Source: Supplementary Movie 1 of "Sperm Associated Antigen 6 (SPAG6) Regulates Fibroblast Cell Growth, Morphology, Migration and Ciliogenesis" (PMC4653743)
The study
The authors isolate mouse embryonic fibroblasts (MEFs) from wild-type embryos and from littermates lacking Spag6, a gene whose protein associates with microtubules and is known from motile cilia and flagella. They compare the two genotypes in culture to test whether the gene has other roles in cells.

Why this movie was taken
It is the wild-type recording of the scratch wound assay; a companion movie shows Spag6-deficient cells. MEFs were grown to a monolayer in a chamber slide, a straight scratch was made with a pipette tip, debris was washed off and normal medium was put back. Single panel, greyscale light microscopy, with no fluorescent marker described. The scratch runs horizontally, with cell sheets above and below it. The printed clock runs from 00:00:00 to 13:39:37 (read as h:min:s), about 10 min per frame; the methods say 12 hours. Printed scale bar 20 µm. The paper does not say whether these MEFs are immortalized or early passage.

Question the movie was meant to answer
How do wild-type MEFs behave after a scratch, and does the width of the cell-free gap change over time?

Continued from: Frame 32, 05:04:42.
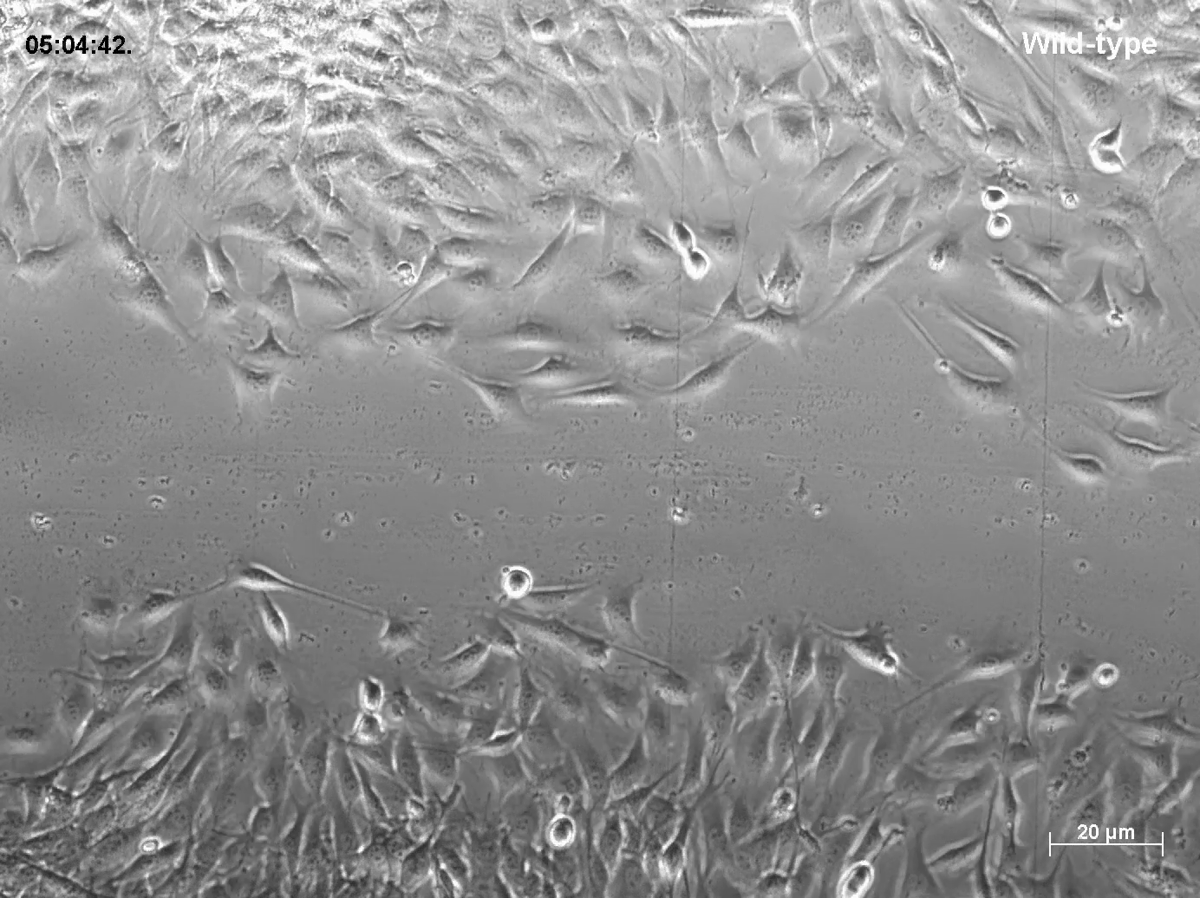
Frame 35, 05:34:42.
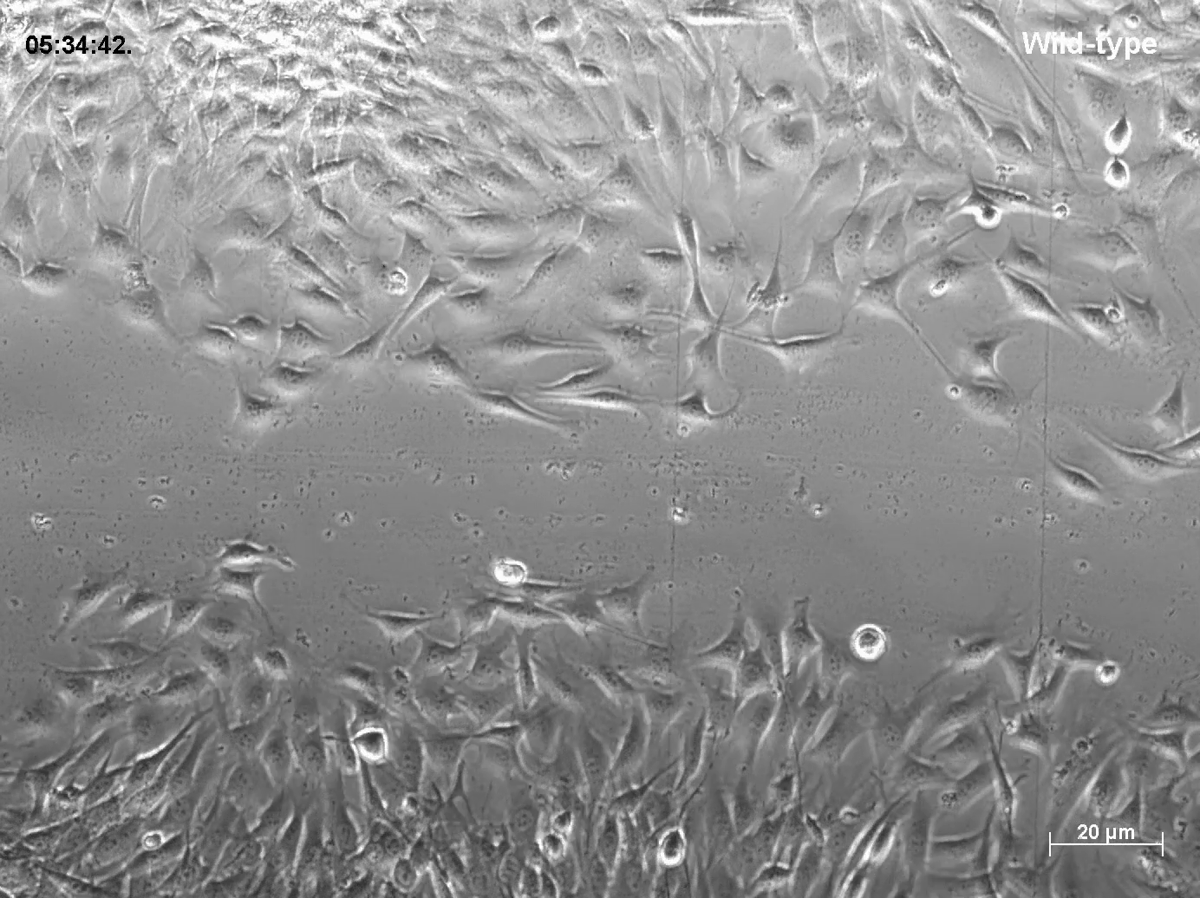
The isolated fibroblast completes a migration cycle by releasing its rear. Its long tail stays anchored beside a neighbour through 05:24, then is drawn in within ten minutes, leaving a compact body slightly farther into the wound, with a follower close beneath it. Probably the last rear adhesions gave way under myosin II tension, so slow front pulling ends in abrupt recoil. Front cells of the upper sheet also creep inward, and the gap narrows modestly.

Division continues to feed the sheets. One upper-sheet pair elongates into two spindles lying end to end toward the wound, so daughters resume migratory shape within about 30 minutes. Of a second pair, one spreads while the other stays rounder, and a bright cell farther back becomes two separating bodies by 05:14.

The lower leader remains rounded, lobed and granular but without clear daughters; mitosis is unproven and blebbing or death remains possible. Another spread cell on that margin rounds by 05:24–05:34, also perhaps entering mitosis.

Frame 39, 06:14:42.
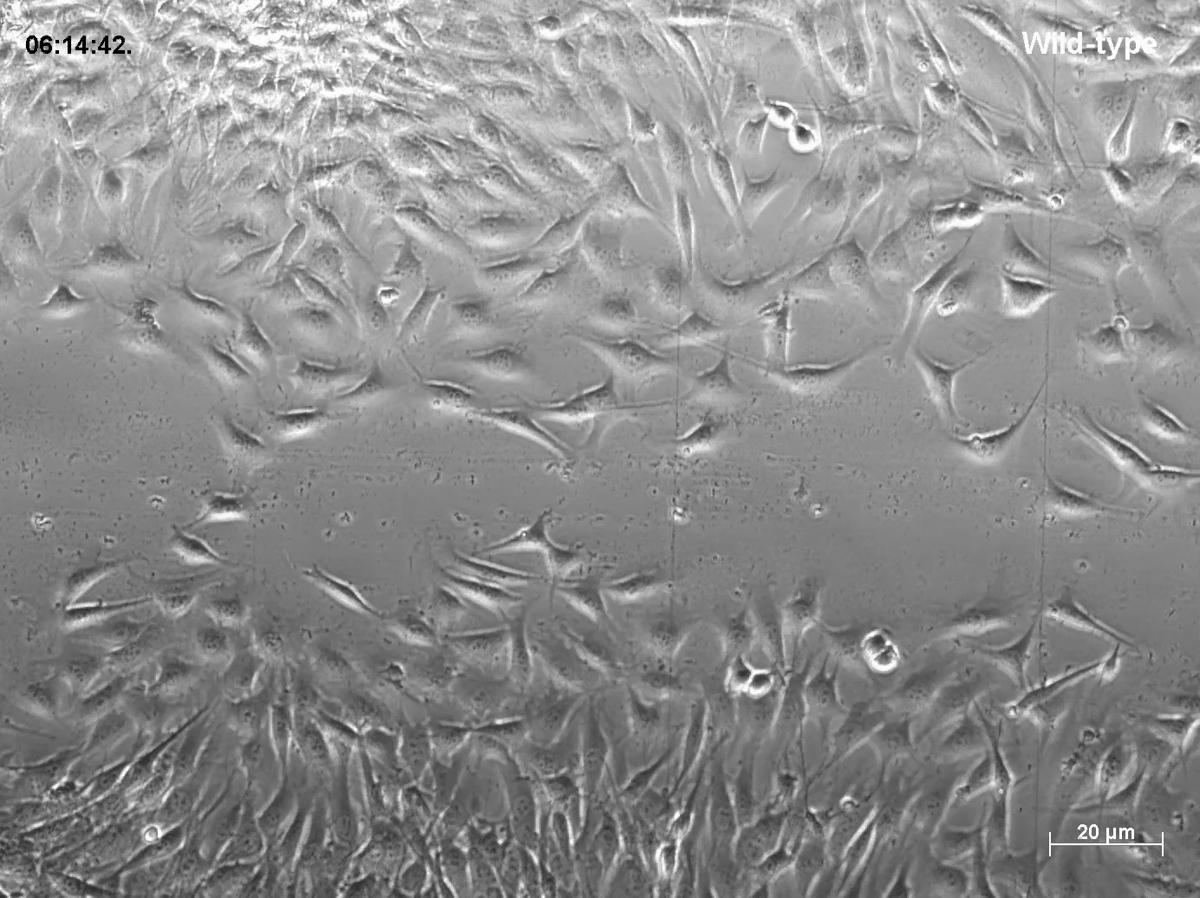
Division and migration now work together at the front, and the gap narrows further, most of all where single cells lead. After releasing its tail, the isolated fibroblast moves clearly inward. Its follower separates from it but also advances, while an upper-sheet cell comes down to meet them. Only a small space is left there, with no contact yet. Probably, losing the rear anchor let front traction move the body.

The rounded lower leader was not dying: by 05:54 it resolves into two adjoining bodies, which are spread by 06:14. That fits mitosis, though the furrow is not clear. The other lower-margin cell that had rounded is two-lobed by 05:54 and its daughters still adjoin at 06:14, while a neighbour rounds at 05:44 and is paired by 06:04. Deeper in each sheet another cell divides, so proliferation is not confined to the wound edge.

At the upper front, one cell draws out two long arms around a crescent-shaped body as it moves inward, probably held by adhesions at both tips.

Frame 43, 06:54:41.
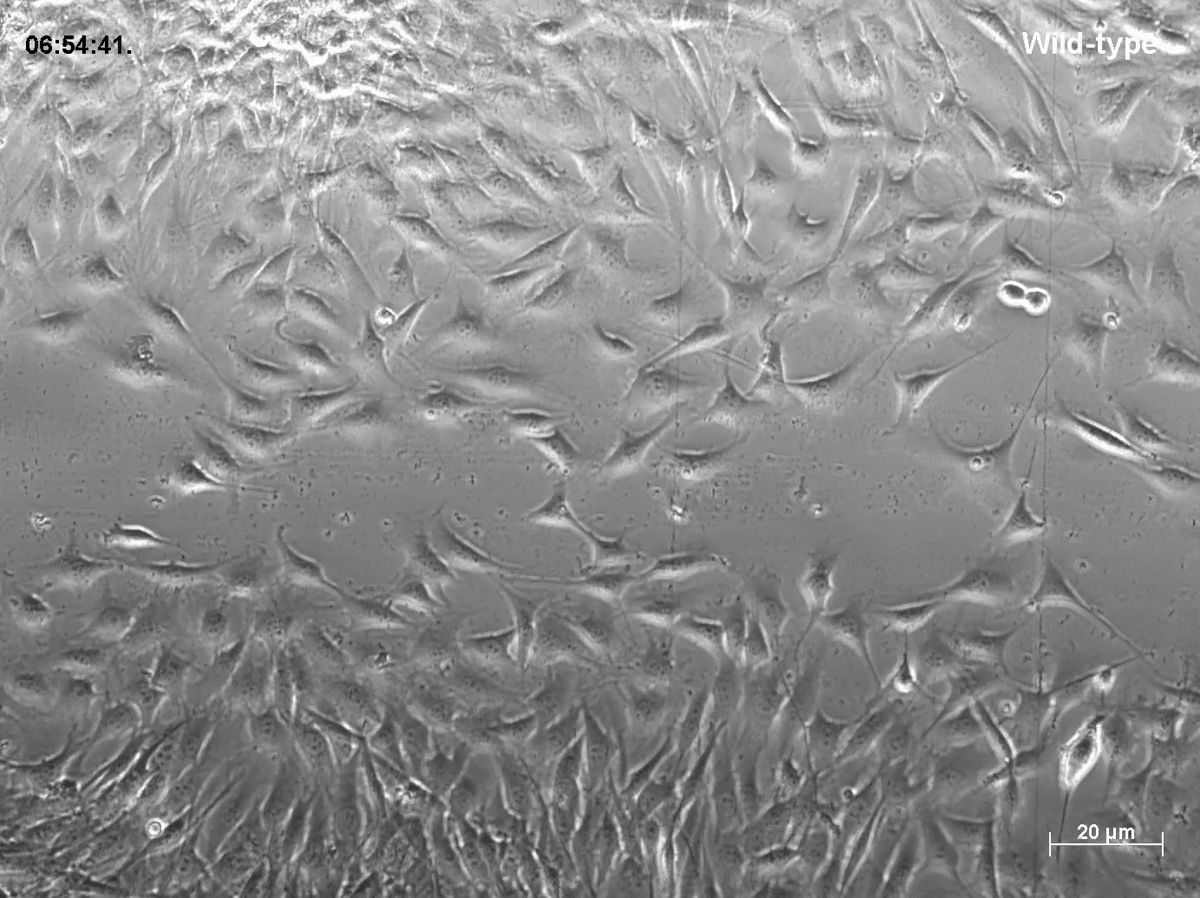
The lead fibroblasts from the two sides are now almost meeting at a few points, so the wound is closing through scattered bridgeheads, with wide bare stretches between. The isolated cell comes up against the cells descending from the upper sheet, apparently making contact, while its former follower turns parallel to the wound and drifts along it. A forward lower-sheet cell also moves to within a very short distance of the upper front. Elsewhere, an upper-front cell becomes triangular and moves inward on a thin tail, nearing a lower cell whose tip points at it. The two-armed crescent cell barely advances, as if its end adhesions restrain it.

Both rounded pairs at the lower margin were divisions. One pair spreads within about 20 minutes; in the other, one daughter flattens along the wound while its sister stays teardrop-shaped, apparently tethered by a thin strand, perhaps a midbody bridge. An upper-sheet cell rounds by 06:24 and is two bodies by 06:44.

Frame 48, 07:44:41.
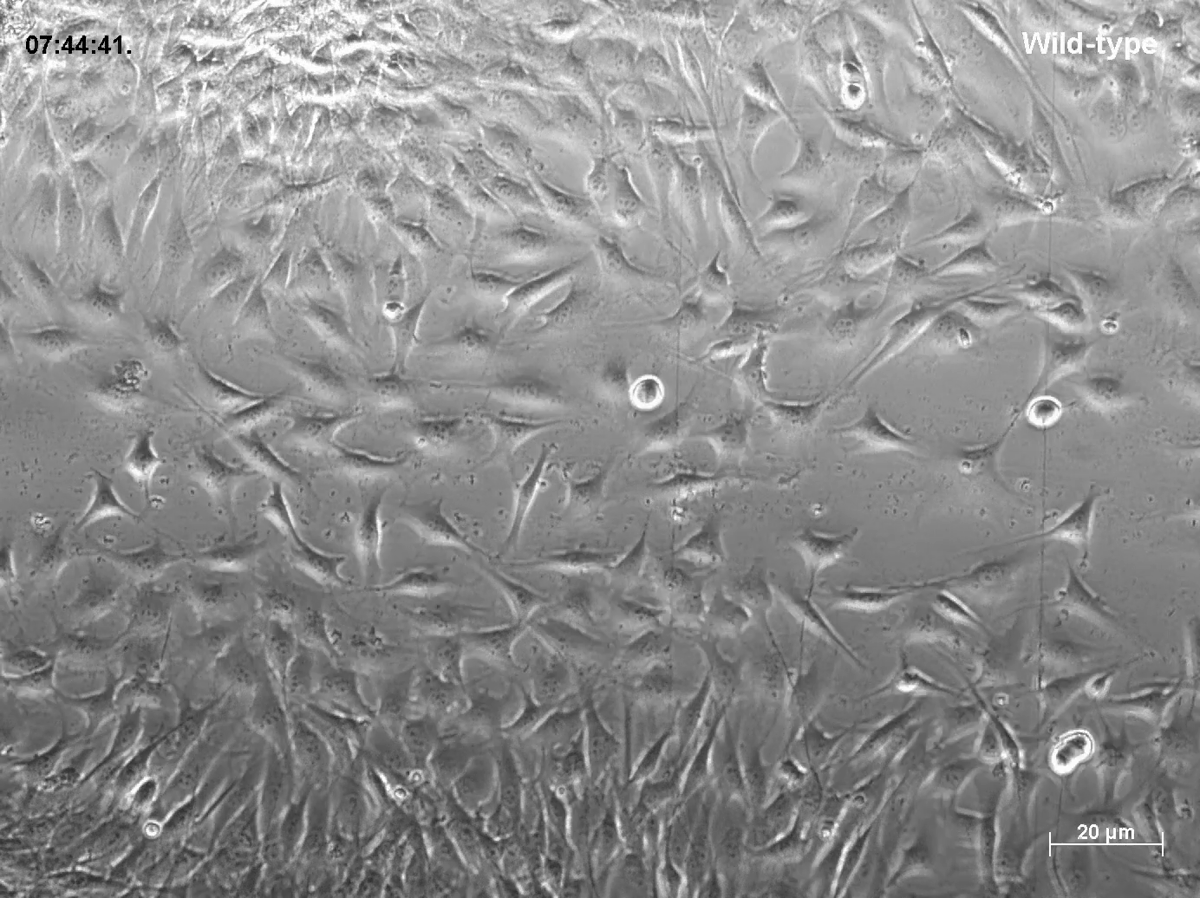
The fibroblasts are turning scattered near-contacts into bridges, so the wound is closing unevenly: in its middle stretch cells from both sides now intermingle and one spindle spans the strip, while bare substrate persists around the two-armed crescent cell. Contact does not simply hold cells. The formerly isolated cell shifts sideways from the upper-front neighbours it had met, while its former follower turns inward and advances. The upper-front triangular cell loses its long tail within ten minutes, probably another rear release, and respreads deeper in the gap beside the lower cell that had pointed at it. By 07:44 both are backing off: the upper cell sends an arm toward its own sheet and leaves a tail behind, and the lower cell draws in its tip. Contact inhibition of locomotion could explain these retreats. A lower-front cell farther along advances on a branched front.

The upper-sheet pair flattens by 07:14, confirming division; the tethered teardrop daughter also spreads. A deeper upper-sheet cell rounds and becomes two-bodied, and a lower-sheet cell becomes two-lobed. Two upper-front cells round by 07:44, probably entering mitosis and temporarily halting migration.

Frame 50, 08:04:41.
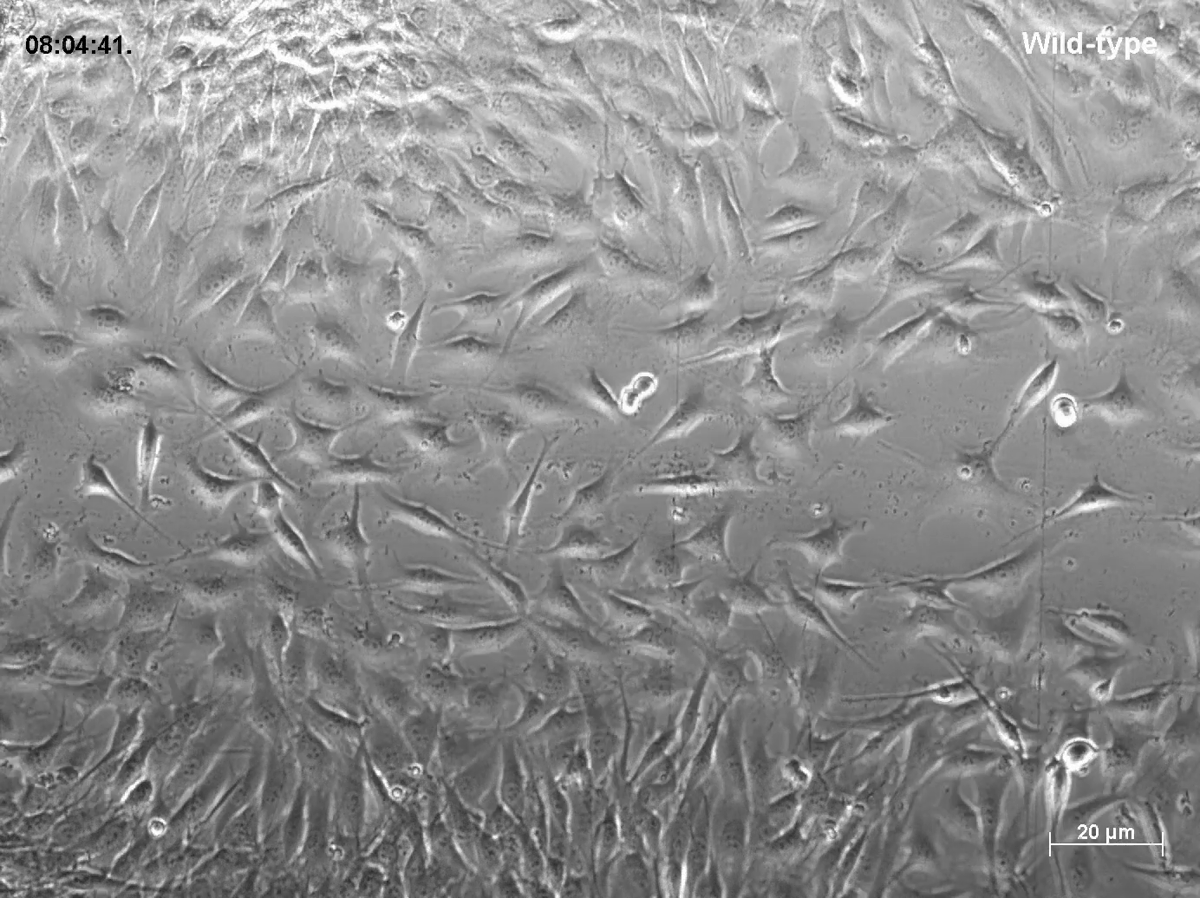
The fibroblasts keep filling the middle of the wound with interleaved cells from both sheets, while the widest remaining opening is being crossed by a few cells that lead with thin protrusions. There, the most forward well-spread upper-sheet cell extends a broad, very thin lamella toward the lower sheet while its body stays nearly still. Behind it, another cell leaves the margin within the last ten minutes and becomes a spindle pointing along the same path, perhaps following its arm or a track of deposited matrix. The upper-sheet cell that had crossed farthest and met a lower cell goes on backing away: it narrows to a spindle, then respreads nearer its own sheet, while the lower cell turns along the wound. Mutual repulsion after contact fits, though chance re-orientation is possible.

Of the two rounded upper-front cells, one becomes two-lobed by 07:54, consistent with cytokinesis, and remains paired. The other is still round and shifts sideways, so mitosis is unproven. The two-lobed lower-sheet cell did divide: one daughter elongates within ten minutes while its sister stays round. The deeper upper-sheet pair also flattens. Sisters therefore rebuild adhesions at different speeds before they can rejoin migration.

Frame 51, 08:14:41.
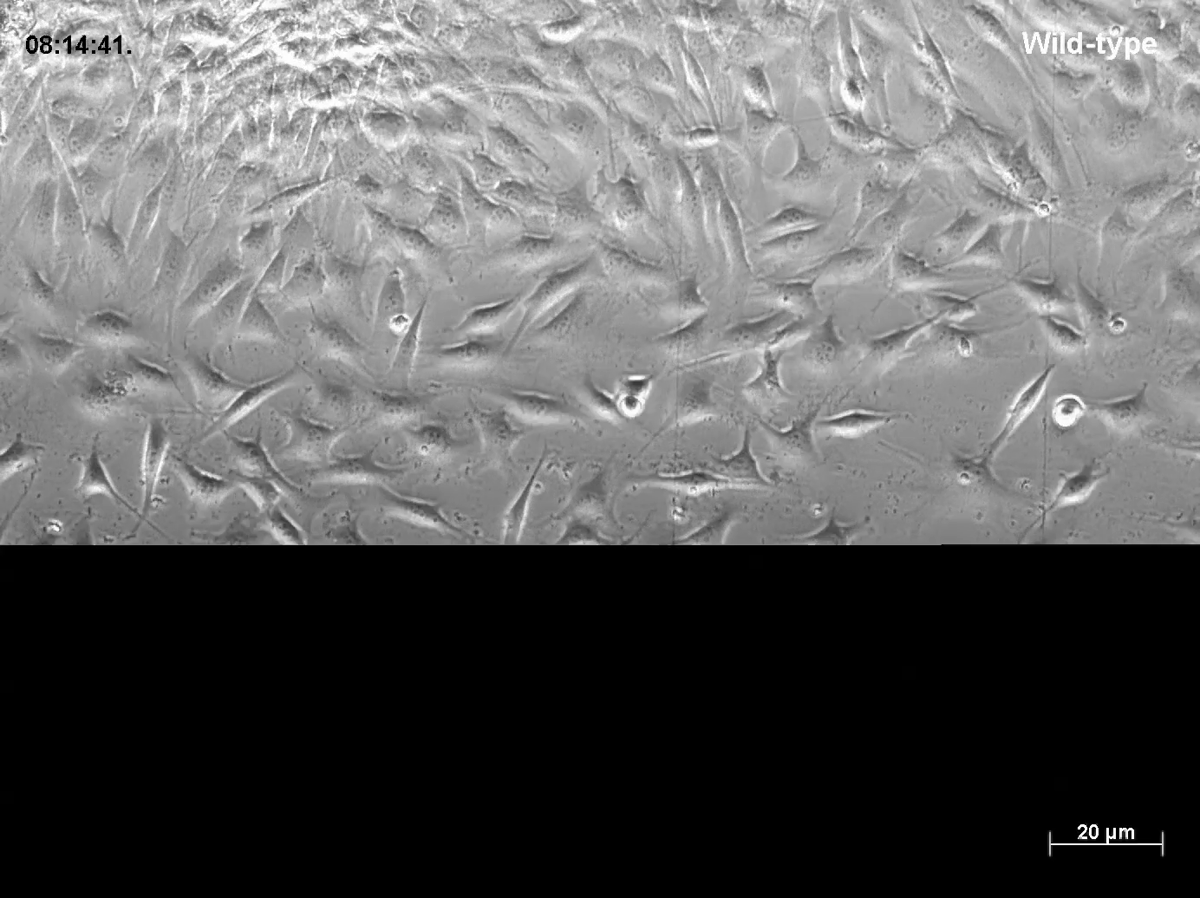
The upper-front fibroblasts keep reshaping inside the wound, with small body movements and no clear wave of advance. In the widest opening, the spindle behind the broad-lamella cell lengthens and creeps toward it until its tip meets that cell's body, which again hardly moves. This supports the idea that it follows the arm or track ahead, though open space alone could also draw it in.

Beside them, the upper-sheet cell that had backed away from a lower cell shortens into a compact body with its tail still trailing toward the lower sheet, so it keeps its reversed polarity while gaining little ground. A triangular upper-front cell becomes a spindle lying along the wound, probably by withdrawing its side protrusions.

In the two-lobed upper-front pair, one daughter becomes wedge-shaped while its sister stays round, strengthening the case for division. The other rounded cell has now stayed round for about 30 minutes without visible daughters, so mitosis remains unproven.

Most of the lower sheet is missing from this image, so gap width cannot be judged.

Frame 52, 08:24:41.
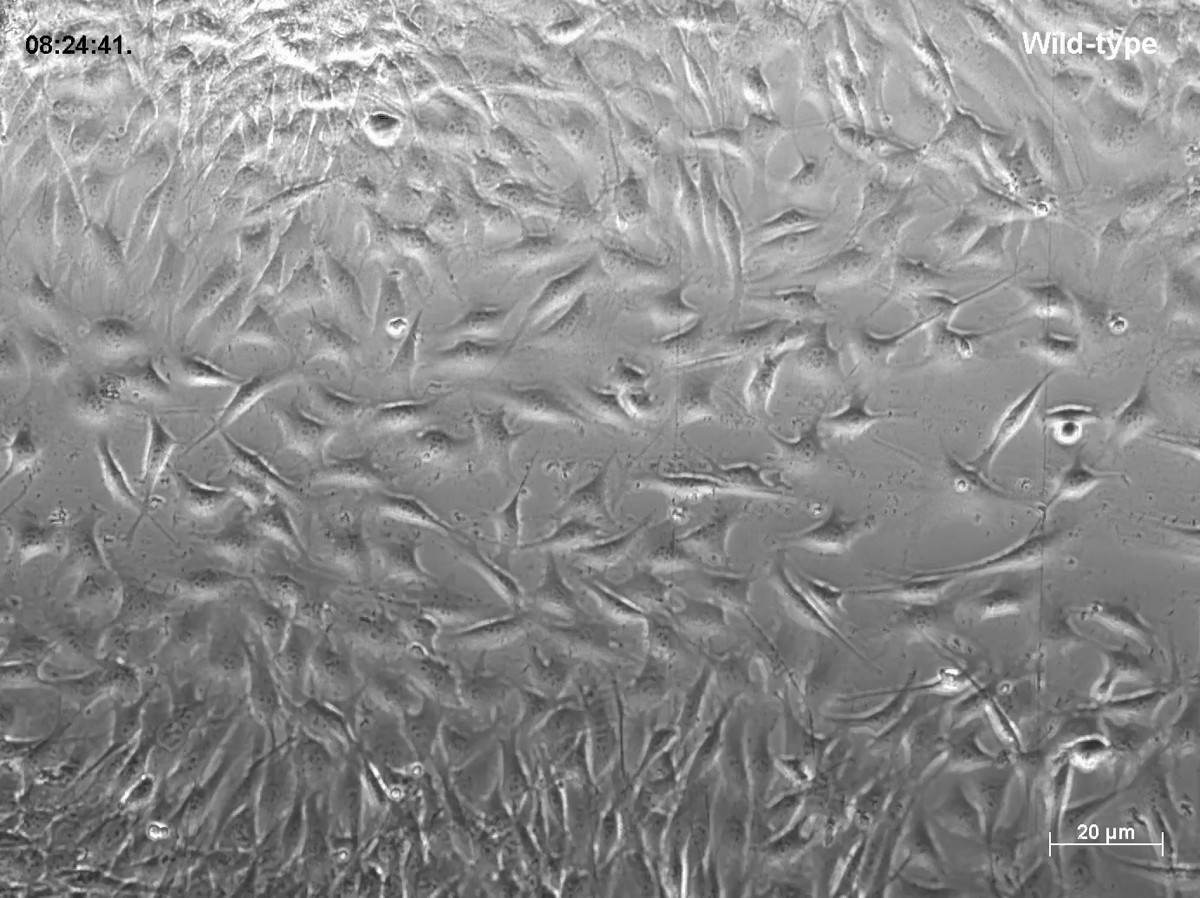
The round upper-front cell was in mitosis after all: it has split into two unequal-looking bodies, a thin flattened one and a still-round sister pressed against it. About 40 minutes of rounding before visible separation fits mitosis, and one daughter is already spreading, probably by rebuilding integrin adhesions first. In the earlier pair, the sister that had stayed round now flattens too, so both cells are regaining the grip needed to migrate. Far behind the upper margin another cell rounds up, perhaps entering mitosis.

Migration adds little in these ten minutes. The cell with the broad lamella narrows into an oblique band while the spindle touching it barely moves, so contact has not yet pulled either cell onward. The upper-sheet cell that had turned back keeps its tail but extends new arms, still choosing a direction. The cell that had become a spindle along the wound is triangular again, so that withdrawal was temporary.

With the lower sheet visible again, interleaved cells occupy the middle of the wound, while the widest opening is still largely bare.

